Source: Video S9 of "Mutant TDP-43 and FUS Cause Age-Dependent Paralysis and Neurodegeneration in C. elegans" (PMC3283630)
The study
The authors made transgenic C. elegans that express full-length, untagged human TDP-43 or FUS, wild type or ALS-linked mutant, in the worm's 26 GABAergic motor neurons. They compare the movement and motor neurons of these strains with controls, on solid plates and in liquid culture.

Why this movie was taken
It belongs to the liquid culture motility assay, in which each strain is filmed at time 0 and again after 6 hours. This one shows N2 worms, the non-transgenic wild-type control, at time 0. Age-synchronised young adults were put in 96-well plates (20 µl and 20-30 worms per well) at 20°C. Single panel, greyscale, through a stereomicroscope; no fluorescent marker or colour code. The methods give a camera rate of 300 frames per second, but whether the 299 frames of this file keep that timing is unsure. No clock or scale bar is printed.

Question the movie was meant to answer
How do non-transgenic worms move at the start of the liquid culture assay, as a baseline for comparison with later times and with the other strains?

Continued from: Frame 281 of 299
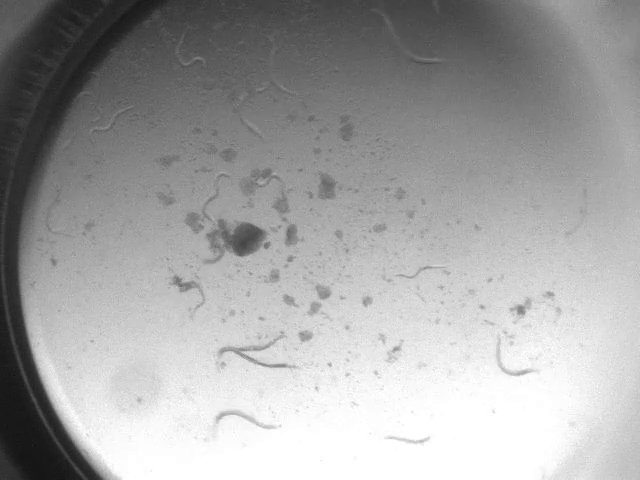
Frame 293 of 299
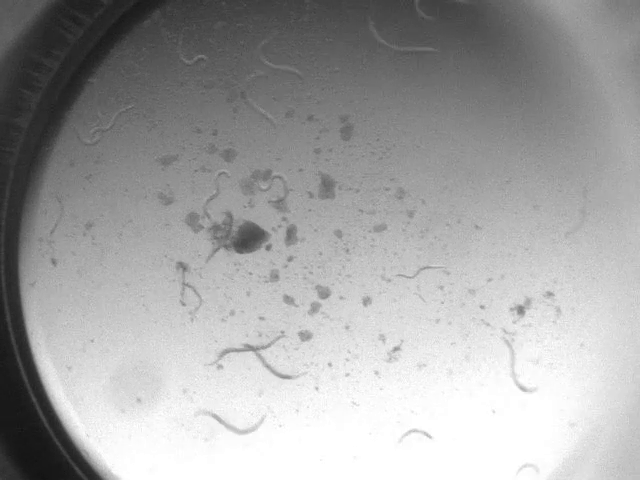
The beating worm below the clump ends its lapse and resumes full alternation. It stays nearly straight until about frame 283, then curls its right end down into the missing arch, straightens, and begins to turn that end up by frame 293. Its motor circuit had therefore only delayed the stroke. The slow worm it crosses keeps most of its posture, but its thin left end uncurls over about ten frames and points outward, so its bend is still creeping along rather than fixed.

The threaded worm unfolds its lower hook until it points straight down, while its upper end emerges from the debris. By frame 293 the lower end slants aside and the upper end hooks, so both ends again bend within one cycle.

The lower-left worm passes its crest toward the right end while a trough forms behind it, then deepens into a U, again fitting bends relayed along the body. The lower-right and upper-right worms complete most of a cycle in these 12 frames, in line with their periods of about 15, so this baseline well still shows no fatigue. The debris-laden worm opens again beside the small worm, and the thin S-shaped worm remains still.

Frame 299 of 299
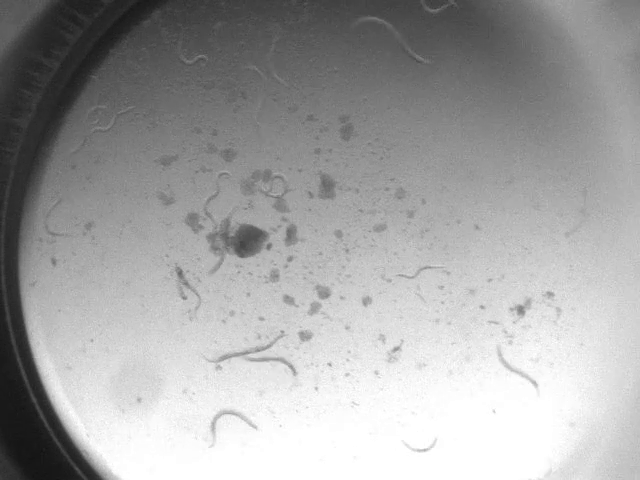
The last frames catch one more half-beat, with alternating dorsal-ventral drive intact. The upper-right worm goes from U through a shallow S to an arch, and the bottom-edge worm does the reverse, both in about six frames. In the lower-left worm, a new crest forms at the left end and deepens as the older trough flattens, again fitting a relayed bend.

The beating worm below the clump drops its raised right end through near-straight into an arch, so its recovery holds. Its slow neighbour makes no swimming stroke, but its body straightens somewhat and its whip-like left tip turns up.

The threaded worm curls its lower end aside, then swings it back downward as its upper end straightens out of the debris, continuing its anchored cycle. The worm to the right of the clump closes into a ring; the small worm and the thin S-shaped worm stay still.

At time 0, then, most wild-type worms swim rhythmically and independently without visible fatigue, but several pause, coil or stay quiet. Comparisons with other strains should therefore use many animals; this clip cannot test six-hour endurance.

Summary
Wild-type worms swim by bending the body alternately to each side. From other work, cholinergic motor neurons contract muscle on one side while GABAergic D-type neurons relax the other, and stretch feedback relays the bend along the body. Without GABA, worms still alternate but swim more slowly (PMC7986531). Neurons are not visible here; the movie shows only their output.

Most free worms reversed bends throughout, with a period of about 12-16 frames, each out of step with its neighbours and without general fatigue. One lower-left worm slowed to about 20 frames per beat (60-123). Bends often began at the leading end and travelled (frames 89-100, 146-155, 263-299); swimmers advanced only about a quarter to a third of a body length in two beats.

The large worm below the clump beat at roughly half the usual rate (33-65), its bends starting at a tapered, tail-like end. It made a deep turn (100-128), reversed fully (137-146), failed to complete a stroke (164-185), then stopped swimming and changed posture only slowly. A worm crossing it kept beating, apart from brief slowing around 219-243 and 275-283. A worm threaded through the clump kept bending. A small worm coiled and uncoiled slowly until another, debris-laden worm came to lie against it (200 onward). A few others moved slowly, and a thin S-shaped one stayed still.

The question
The movie answers the question partly. Non-transgenic worms start the assay mostly as vigorous, rhythmic swimmers that bend fully to both sides: frames 26-33, 137-164 and 263-299 show this best. The baseline is not uniform: about half a dozen of some twenty visible animals pause, coil or stay quiet.

Absolute rate is uncertain. At 300 frames per second a 14-frame period would be an implausible 21 cycles per second; 25-30 frames per second would give about 2, matching the just over 4 side-to-side thrashes per second reported for healthy wild-type worms (PMC2729753). Every third frame nearly repeats the one before, so this file was probably resampled. The six-hour movie of the same strain lacks such repeats, so beats per frame should not be compared directly between the two. I did not count every animal's beats. This movie contains neither the six-hour point nor other strains, so it cannot show decline or protein toxicity.

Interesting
1. The large worm stopped swimming after about frame 185, although it had bent fully both ways earlier. From about 203 to 263 its tapered end slowly bent the opposite way, turning a U into an S. This suggests a change of behavioural state, not lost inhibition. Wild-type worms in liquid do alternate swimming with quiescence lasting minutes (PMC2834598), though this lapse is seen for far less time. I am confident of the lapse and unsure of its cause, and think it likely that the worm had been swimming backward. Longer single-worm filming with calcium imaging of motor neurons and muscle would test whether drive persists on one side or falls.

2. The threaded worm kept cycling in about 15-20 frames (frames 194-296), only slightly slower than free swimmers, while the debris deformed around it. The rhythm may tolerate a partial anchor. I am fairly sure from frame 167 on, when one body is seen through the neck with both ends free; earlier, overlapping worms confuse it. Holding single worms at mid-body in microfluidic channels, and comparing bend timing on either side, would test this.

3. The thin S-shaped worm kept almost the same posture from frame 1 to 299, shifting only slightly around the time a swimmer brushed it (about 100-150). It could be quiescent, unhealthy, dead or even a shed cuticle; I cannot distinguish these. Higher magnification, looking for pharyngeal pumping and a response to gentle touch, would help and would show whether such objects should be scored.

